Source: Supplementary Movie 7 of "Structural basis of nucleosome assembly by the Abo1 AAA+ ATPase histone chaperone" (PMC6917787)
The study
The authors examine Abo1, the fission yeast (Schizosaccharomyces pombe) member of the ATAD2 family of AAA+ ATPase histone chaperones, using purified protein made in insect cells. AAA+ ATPases are ring-shaped motors built from several subunits; Abo1 purifies as a hexamer. Methods include single-molecule DNA assays, cryo-EM and high-speed atomic force microscopy (HS-AFM).

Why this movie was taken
It shows the Walker B mutant of Abo1 (E372Q, deficient in ATP hydrolysis) in the presence of ATP, for comparison with wild-type Abo1 filmed with ATP. No cells, DNA or fluorescent markers are described for these recordings. Molecules lie on chemically modified (APTES-treated) mica in buffer and are scanned by a tapping-mode tip at room temperature. The image is surface height: by the usual AFM convention, brighter means taller and black is the mica. Single panel, 90 frames, no printed clock or scale bar. The paper gives 5 frames per second for its Abo1 snapshots with ATP; whether that applies to this file is not stated.

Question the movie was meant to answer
Does the shape of the mutant molecule change over time when ATP is present, and if so, how?

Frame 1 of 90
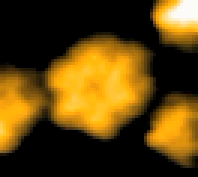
Abo1 is a histone chaperone motor built from six copies of one protein arranged in a ring, and here a single mutant hexamer lies on mica with its ring face toward the tip. In AAA+ rings generally, ATP binds near the interfaces between subunits, and binding, hydrolysis and release shift the subunits relative to one another. Cryo-EM of Abo1 found a symmetric ring without nucleotide or with ADP, but an asymmetric, opened spiral with ATP (PMC7289582); that motion is thought to act on histone H3 at the central pore. The Walker B glutamate activates the water that attacks ATP, so E372Q should bind ATP but hardly hydrolyse it. The movie therefore asks whether a ring that cannot hydrolyse still changes shape, and whether it can change back.

At the start, the central molecule is a closed ring: six lobes, probably one per subunit, surround a shallow central dip that fits the pore, and no gap interrupts the circle. The tip is too broad to show the pore's true depth. The subunits are not all equally tall, with the outer edge on one side lower, which could reflect real asymmetry, a slight tilt on the mica or tip shape. The neighbouring particles are cut off by the field, one much taller, and the left one is close enough to be joined to the ring by low signal. A single frame cannot show whether the ring is static or whether ATP is bound.

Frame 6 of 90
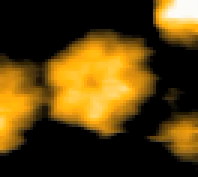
The mutant hexamer holds its closed, symmetric shape across these six frames, about a second if the 5 frames per second rate applies. The six lobes keep their places, no gap opens between subunits, and the central dip persists. The dip looks deeper in some frames than others, and the subunits on one side of the ring read slightly taller from frame 4. These shifts are close to the frame-to-frame flicker, so I would not call them a conformational step. A symmetric ring is not proof of bound ATP: cryo-EM of Abo1 found it without nucleotide or with ADP, whereas ATP gave an asymmetric spiral (PMC7289582). The ring may still be waiting to make that change, and the stretch is too short to exclude slow or rare motions.

The abrupt event is in the neighbour beside the ring's lower right edge: between frames 5 and 6 it loses nearly half its visible area, leaving a faint patch and ragged, streaked edges. It probably shifted on the mica or was disturbed by the tip. Because the field cuts it off, breakage or subunit movement remains possible, and it cannot be read as ATP-driven change.

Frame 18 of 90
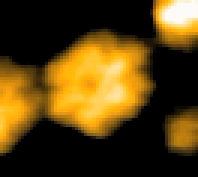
The mutant hexamer still does not open. Over these 12 frames (about 2.4 seconds if 5 frames per second applies), all six lobes stay in the circle, the central dip persists and no gap appears between subunits. This extends the evidence for a long-lived symmetric state. Because ATP-bound Abo1 is asymmetric in cryo-EM, the ring may not yet have taken up the ATP conformation, though nucleotide occupancy is not visible here.

The ring is not completely rigid in height. Its tallest subunits are at the lower right, bottom and lower left through most frames to 12, then the two on the right stand highest from frame 14 to 18. Because this spans adjoining subunits without separating them, a slight tilt or flexing on the mica is more likely than a nucleotide-driven step, and a changed tip contact could also contribute.

The lower-right neighbour keeps changing its outline and ends smaller and rounder. It is probably loosely attached and nudged by the tip, while the central ring stays anchored.

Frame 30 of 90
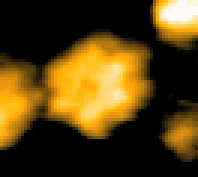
The mutant hexamer stays a closed ring through frame 30, with all six subunits in place and no gap between them. The same three adjoining subunits, two on the right and one at the bottom, stay among the tallest. The height emphasis noted earlier does not settle on the right-hand pair: the bottom subunit stands out again in several frames, which favours small tilting or flexing over a lasting step. The central dip blurs at frames 22 and 30 but is round again between them, so the pore shows no sustained change. Thirty frames without a break show that the symmetric state can last at least six seconds at 5 frames per second. They do not show that the mutant is unable to move, because a rare step driven by ATP binding could still come, and only wild type filmed with ATP can show what hydrolysis adds.

The lower-right neighbour enlarges around frames 26 to 28, then shrinks again, so its earlier shrinkage was not permanent loss. Breaks across single scans suggest it shifts faster than one frame, probably because it is loosely attached.

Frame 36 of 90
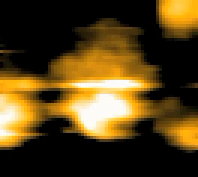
The mutant hexamer keeps its closed six-subunit ring through frame 35, then its image is abruptly disrupted in frame 36. Until then no subunit interface opens, and the central dip blurs at frame 33 but returns. Height emphasis passes from the right-hand pair to the bottom subunits, including the lower-left one, by frame 34, then evens out. That gradual drift across adjoining subunits again suggests tilt or flexing.

The disruption of frame 36 is not itself an ATP-driven step. The ring reads low in its upper half and far too tall in its lower half, while the left-hand neighbour is streaked along the same scan lines and the tall upper-right particle also loses apparent height. Separate molecules would not change together through their own ATP cycles, so a sudden change in tip force, tracking or contamination fits best. The tip may have pushed, tilted or damaged the hexamer, and a real conformational step could be hidden inside this frame. Which subunits stand in their old places once the image clears will help to separate these possibilities.

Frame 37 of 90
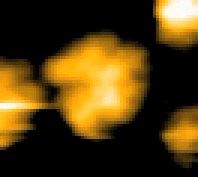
The mutant hexamer has broken its symmetry: in frame 37 the lower-left lobe of the ring is missing, while the other five stand at nearly the same angles and heights as before. The lost lobe falls to about half its earlier displayed height, and its outer end to far less, leaving a gap between the upper-left and bottom lobes. The pore wall on that side drops below the level of the pore, so the central dip is no longer enclosed and runs out through the gap. The tall material sits mainly on the opposite, right-hand wall.

The upper-right particle has regained its height, so tip tracking has largely recovered, although the left-hand neighbour is still streaked. A blunter tip or a tilt of the whole molecule would alter all the lobes, not remove one. Most likely one subunit has sunk or shifted. In published work, lobes vanish in this way when subunit heights separate at the seam of the ring, and the Abo1 Walker B mutant did so only once per molecule (PMC10539301).

The step comes straight after a disturbance shared by separate molecules, so a tip knock may have triggered it, or torn material away, and the frames cannot exclude either.

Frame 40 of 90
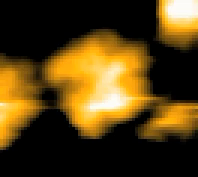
The mutant hexamer stays in its broken-symmetry form and does not regain the lost subunit lobe. Through frame 40 five lobes keep their places, the lower-left one stays at roughly half its former displayed height, and the gap it leaves slopes down from the pore to the outside. The tallest material remains on the intact wall opposite, running toward the bottom lobe. Because this shape repeats in frames 38 and 39, where streaking is slight, a passing tracking error does not explain it. A subunit lowered at an opened seam fits best and resembles the asymmetric spiral that ATP gives in cryo-EM of Abo1. If so, ATP binding could have driven the step and missing hydrolysis could hold it, but nucleotide is not visible and tip damage is not excluded.

The lower-right neighbour moves closer and changes outline every frame, as expected of a loosely held molecule. In frame 40 a faint bridge links it to the hexamer. That bridge, the hexamer's extra height and streaking in the left neighbour lie along nearby scan lines, so a tip disturbance or dragged material is likelier than binding.

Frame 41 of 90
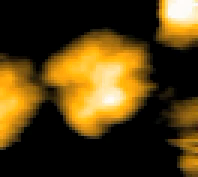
The mutant hexamer keeps its five-lobed, broken-symmetry form, while its loosely held lower-right neighbour comes away. The faint bridge between them is gone in frame 41. The neighbour now lies farther off as a low, scan-broken patch with a separate streaked part below it, so it probably moved while the tip was crossing it. Contact lasting no more than a frame argues against stable binding and supports a tip disturbance or dragged material.

In the hexamer, the lower-left subunit is still down and the gap still opens inward to the pore, with the tall wall opposite unchanged. The left-hand neighbour is now free of streaks, so the missing lobe does not depend on poor tracking. The small notch on the right edge lies between two right-hand lobes, where a groove was already present in the symmetric ring. No second subunit has moved.

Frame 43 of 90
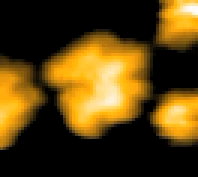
The mutant hexamer remains in its broken-symmetry form, and no further subunit steps. The lower-left lobe recovers a little in frame 42 but stays far below its old height, and the gap still slopes down from the pore to the outside. The right-edge notch fades in frame 42 but returns at the same place in frame 43, where the symmetric ring also had a groove, so it probably marks an ordinary boundary between neighbouring subunits.

In frame 43 the lobes separate more clearly while the left neighbour also gains a dent, which could reflect a sharper tip contact. The missing lobe does not reappear under that sharper view, so tip blunting is a poor explanation for it.

The lower-right neighbour re-forms as a compact, taller particle by frame 43, so its broken image in frame 41 was probably motion during scanning. The upper-right particle abruptly loses apparent height, through movement, lost material or changed tip contact. The hexamer's held asymmetry contrasts with these loosely attached neighbours.

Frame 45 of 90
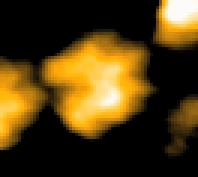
The mutant hexamer stays in its broken-symmetry form, and the changes here belong mainly to its neighbours. The lower-left subunit is still down, and its gap runs inward without a wall to the former pore; near the pore its floor stays well above the mica, as expected if protein still lies there. The right-edge indentation persists in broader form, supporting an ordinary boundary between subunits. The lobe below it looks pointed in frame 45, but one frame cannot separate subunit movement from tip-dragged material.

The lower-right neighbour breaks across scan lines in frame 44, then becomes a low patch with a faint tail, probably because it shifted again or left only part of itself in view.

The upper-right particle is streaked in frame 44 and tall again in frame 45, so its earlier height loss was not permanent loss of material. The hexamer shows no attempt to return to the symmetric ring.

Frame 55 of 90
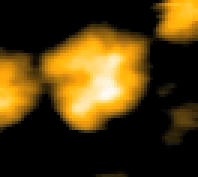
A second subunit of the mutant ring appears to drop for one frame: in frame 46 the upper-left lobe, next to the gap, loses its outer end almost to the mica and the outline becomes oval, then the lobe is back in frame 47. Its edge is smooth over many scan lines, so a brief real movement or a tip push is likelier than streaking, but one frame is weak evidence. The lower-left lobe does not return with it and stays down through frame 55, about two more seconds if 5 frames per second applies. The two neighbouring lobes therefore differ: one recovers at once, the other is held low. In wild type filmed with ATP for the same study, lobes drop for tens of frames and then recover, as this one does not.

The bottom lobe rises from about frame 50. It peaks in frame 54, when the left neighbour is also overtall and a streaked bridge crosses to the lower-right neighbour on nearby scan lines; this shared peak is a tip or tracking effect and is gone in frame 55. The gap is shallower in frame 55 but remains open to the pore.

The lower-right neighbour is otherwise low, broken patches, and the upper-right particle loses height after frame 48, so loosely held material is still moving around an anchored hexamer.

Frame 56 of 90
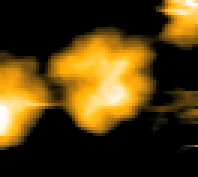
The left-hand neighbour changes most here, while the mutant hexamer keeps its five-lobed, broken-symmetry form. The neighbour's lower half becomes much taller and reaches farther down, and a thin spike runs from it toward the hexamer along a few scan lines. The hexamer gains no height on those same lines, so this is not the shared disturbance of frame 36. The neighbour probably tilted, shifted or picked up loose material during the scan, and the spike is likelier to be dragged material than a bond between hexamers.

In the hexamer, the lower-left subunit is still down and the gap deepens again after the shallow frame 55. The bottom lobe has lost some of the height it gained from frame 50, so that rise was partly reversible, as with tilting or flexing. The right-edge notch is clearer again, supporting a subunit boundary there. The hexamer and its neighbours have all shifted slightly the same way, which is drift. No subunit returns to its old place.

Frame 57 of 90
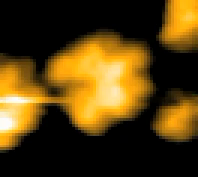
The lower-right neighbour comes back as a compact, rounded particle in a single frame, after more than ten frames mostly as low, broken patches. Assembly from fragments that fast is unlikely. A loosely held molecule probably came to rest, or slid back into view, long enough to be scanned whole. It stays separate from the mutant hexamer, so this is not binding.

The hexamer keeps its broken-symmetry form, with the lower-left lobe down, the tall intact wall opposite and the right-edge notch still present. The gap is about as deep as in frame 56, so its shallower look in frame 55 was flicker and not the start of recovery.

The left neighbour's thin spike recurs and now crosses the gap to the hexamer's lower left side. Its return suggests loose material lingering between them, but its confinement to a few scan lines still favours tip dragging over a stable bond.

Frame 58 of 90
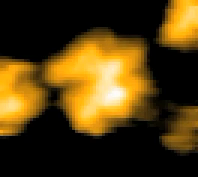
The lower-right neighbour loses its compact shape again after a single frame, so its rest on the mica was brief. It is now lower, farther from the mutant hexamer and broken across scan lines, as expected of a loosely held molecule moving while the tip crosses it.

The hexamer keeps its broken-symmetry form, but its lower right margin drops to a faint shelf, leaving the right-hand lobe pointed. A similar point appeared in frame 45, also while the neighbour was a low patch, so it may reflect a flexible subunit edge or material dragged between the two molecules. The intact wall beside the shelf is taller, which could be local tilting, but one frame cannot establish a second subunit step. The gap at the lower left is as deep as before, so the lost lobe is still held down.

The left neighbour's spike has gone and its lower half is less tall, which weakens the case for a stable bond and favours transient loose material.

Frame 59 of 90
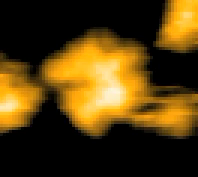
The loosely held lower-right neighbour swings back against the mutant hexamer and touches it, or nearly does, in frame 59. It is taller and closer than in frame 58, and two main strands join it to the hexamer's lower right side with a low gap between them. The left neighbour is not streaked on those lines, so this is a local event, unlike the shared disturbance of frame 36. The strands run along the scan lines, so the neighbour probably jumped back and forth as the tip crossed, or loose protein was dragged between the two. A real contact is possible, but the bridge in frame 40 was gone one frame later, so binding would need to persist to be credible.

The faint shelf and pointed lobe of frame 58 are now merged into this bridge, which favours mobile material there over a stepping subunit. The tall intact wall stays in place, and on the far side the gap left by the lower-left subunit is deeper than in frame 58 and still open to the pore, so contact neither restores the ring nor disturbs another subunit.

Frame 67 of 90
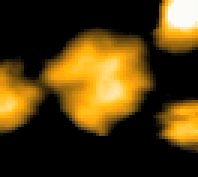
The mutant hexamer stays in its broken-symmetry form for another eight frames (about 1.6 seconds at 5 frames per second), and its contact with the lower-right neighbour does not last. The strands are essentially gone by frame 60, leaving at most a faint trace, so dragged material or a brief touch is likelier than binding. The hexamer's lower right margin is smooth again, which supports mobile material, not a displaced subunit, as the source of the earlier shelf.

The tall intact wall and the five remaining lobes keep their places, with only a modest loss of height by frame 67. The lower-left lobe stays down in every frame and the gap is, if anything, a little deeper than just after the break. A subunit held at an open seam fits this, as expected if the mutant cannot hydrolyse ATP to reset the ring; permanent damage would look the same.

The neighbour still alternates between split and rounded outlines, as a loosely held molecule would. The upper-right particle suddenly becomes very tall in frame 67, perhaps by tilting or gaining material; the hexamer shows no matching rise.

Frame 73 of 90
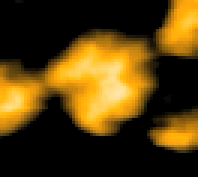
The mutant hexamer keeps its broken-symmetry form for six more frames, with the lower-left lobe still down and the gap open to the pore. A bright streak over the upper lobes in frame 68 lasts one frame and is probably a tip effect. The lobe on its right side reaches outward and stands taller in frame 72, with a clearer notch above it, but it has mostly fallen back by frame 73. One such excursion suggests a flexible subunit or tip drag. By frame 73 the upper-left lobe, bordering the gap, has also gained height. That probably reflects slight tilting or flexing of a subunit that has lost support on one side.

The low link between the hexamer and its left neighbour is broader in frames 72 and 73. A link of similar strength was present through most of the first 35 frames, so the two probably lie close enough to touch throughout, though tip broadening can merge close neighbours.

The upper-right particle loses its extreme height by frame 68, favouring transient loose material or tilt. The lower-right neighbour becomes rounded by frame 72, then flattens again in frame 73, as expected if it is still loosely held.

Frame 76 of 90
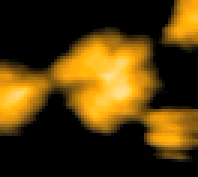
The loosely held lower-right neighbour jumps back against the mutant hexamer in frame 76, after lying lower and clearly separate in frames 74 and 75. Its top begins abruptly along one scan line and its bottom is broken, so it probably moved while the tip was crossing it. A low bridge joins it to the hexamer's lower right margin, but earlier bridges there vanished within a frame or so, so this is not yet evidence of binding.

In the hexamer, the upper-left lobe loses the height it had gained by frame 73 in steady steps over frames 74 to 76, which supports reversible tilting or flexing. The intact right-hand wall stays tall, and the lower-left subunit is still down, with its gap open to the pore. The right-hand lobe reaches outward again, so that subunit edge is probably flexible. The six-lobed ring does not return.

The link to the left neighbour persists in every frame, making touching more plausible, though tip broadening could still merge them.

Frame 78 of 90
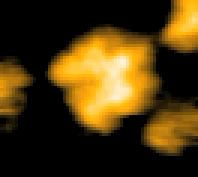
The left-hand neighbour comes away from the mutant hexamer, breaking a link that had been present in every earlier frame, though weakly in some. The link thins in frame 77, and by frame 78 bare mica separates the two, while the neighbour is lower and broken across scan lines, probably because it was moving as the tip crossed it. The hexamer's upper-left lobe stays whole, and the lower-left subunit neither rises nor falls further. The neighbour is therefore not what holds that subunit down.

The upper-left lobe rises again from frame 77, and the intact wall is taller in frame 78, much as in frame 73. This recurrence favours reversible tilting or flexing, perhaps eased by the neighbour's departure, though changed tip contact could add to it. Frame 77's sharp tall spot and short right-hand tail lie on the same scan lines as a spike on the left neighbour, so they are probably tip effects.

The lower-right neighbour is compact but low, with only a faint trace toward the hexamer, so its contact in frame 76 was again brief.

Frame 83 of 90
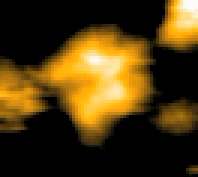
The mutant hexamer keeps its broken-symmetry form, but the margin of its bottom lobe, on the other side of the gap, gains loose material. A low tongue reaches away from the lobe in frame 81, shortens in frame 82 and is longest in frame 83. It spans many scan lines, so simple streaking does not explain it. A loosened part of a subunit or loose protein at the margin could, and its reversal argues against steady unfolding. The lower-left lobe recovers slightly in frame 82, well short of its old height, and is down again in frame 83.

The top lobe rises abruptly in frame 83. A short streak on the hexamer's right edge lies on the same scan lines, so part of that height may be a tip effect. The gap stays open to the pore throughout.

The left neighbour touches or nearly touches the hexamer again in frame 79, largely separates in frame 80 and is linked in frames 81 to 83, so the separation at frame 78 was only brief. The lower-right neighbour's strands in frame 80 are gone by frame 81, after which it stays low and rounded, again favouring fleeting contact or drag over binding.

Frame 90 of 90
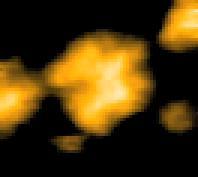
The mutant hexamer ends the movie with its symmetry still broken, while the left-hand neighbour settles onto the mica. The lower-left subunit stays down in every frame to 90 and the gap remains open to the pore. The neighbour is still scan-broken in frame 84 but compact and tall from frame 85 on, and its low link to the hexamer persists. That makes sustained touching plausible, though tip broadening could still merge them.

The bottom lobe's tongue is nearly gone by frame 84. A separate low patch lies just beyond that lobe in frame 86, streaked material in frame 88 and another patch in frame 90, while the lobe stays whole, so I would now read the tongue as loose protein at the margin. The top lobe's sharp rise is gone in frame 84; the upper-left lobe is tall in frames 84 and 85, then sinks back, again favouring reversible flexing.

Overall, one ring stayed symmetric for 35 frames, lost one lobe across the disturbed frame 36 and held that shape for 54 frames. Wild type filmed with ATP in the same study loses and regains lobes repeatedly. Published comparison likewise found that the Abo1 Walker B mutant breaks symmetry once and then stays asymmetric (PMC10539301). The likeliest reading is that ATP binding can open the ring and hydrolysis is needed to reset it, although a tip knock may have set off the change here.

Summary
Abo1 is a six-subunit AAA+ ring. In cryo-EM its ring is symmetric without nucleotide or with ADP, and an asymmetric, opened spiral with ATP (PMC7289582); this motion is thought to act on histone H3. E372Q should bind ATP but barely hydrolyse it, although bound nucleotide cannot be seen here.

Times assume 5 frames per second. From frames 1 to 35 (about 7 s) the mutant hexamer is a closed six-lobed ring with an enclosed central dip and only small height drifts. In frame 36 a disturbance shared with separate molecules distorts the image. From frame 37 one lobe, at the lower left, is missing: it reads about half its former displayed height, while the other five keep their places. The pore wall on that side falls below pore level, so the pore opens through the gap. This lasts for all 54 remaining frames (about 11 s). The upper-left lobe beside the gap drops for frame 46 only. Other height changes are flexing, tilt or tip effects. Neighbours shift, touch and separate around this anchored molecule.

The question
Yes: the mutant changes shape once, from a symmetric ring to a ring with one lobe lost, and does not change back. In the study's wild-type recordings with ATP, lobes drop and recover, more than once and at more than one position. Published comparison also reports repeated breaking and recovery in wild type, but a single break that then stays locked in the Abo1 Walker B mutant (PMC10539301). The likeliest reading is that hydrolysis is not needed to break symmetry, which ATP binding may do, but is needed to restore it. In this molecule the cause remains open, because the break coincides with the disturbance of frame 36: a tip knock could have triggered it or displaced the subunit. One molecule cannot settle this.

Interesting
First, the lost lobe and the tip disturbance coincide. Loss of one lobe with five unmoved fits a subunit step better than tilt or a blunter tip, but tip forces can disrupt protein contacts (PMC7496922). Confidence is high for the lobe loss, moderate for an ATP-driven cause. Filming many mutant molecules at several tip forces, with and without ATP, would show whether the break depends on force or nucleotide.

Second, the upper-left lobe drops and recovers within one frame, next to a lobe that never recovers. The subunits flanking the seam may be less well held than the rest. Confidence is low, from one frame. Counting brief losses by position relative to the seam in many mutant rings would test it.

Third, the left neighbour is linked to the hexamer from the start, separates at frame 78 and is linked again from frame 81, yet the lost lobe stays down throughout. The neighbour is therefore unlikely to hold that subunit down. The link may be a weak contact or only tip broadening; confidence is low. Recordings at lower surface density could tell them apart.

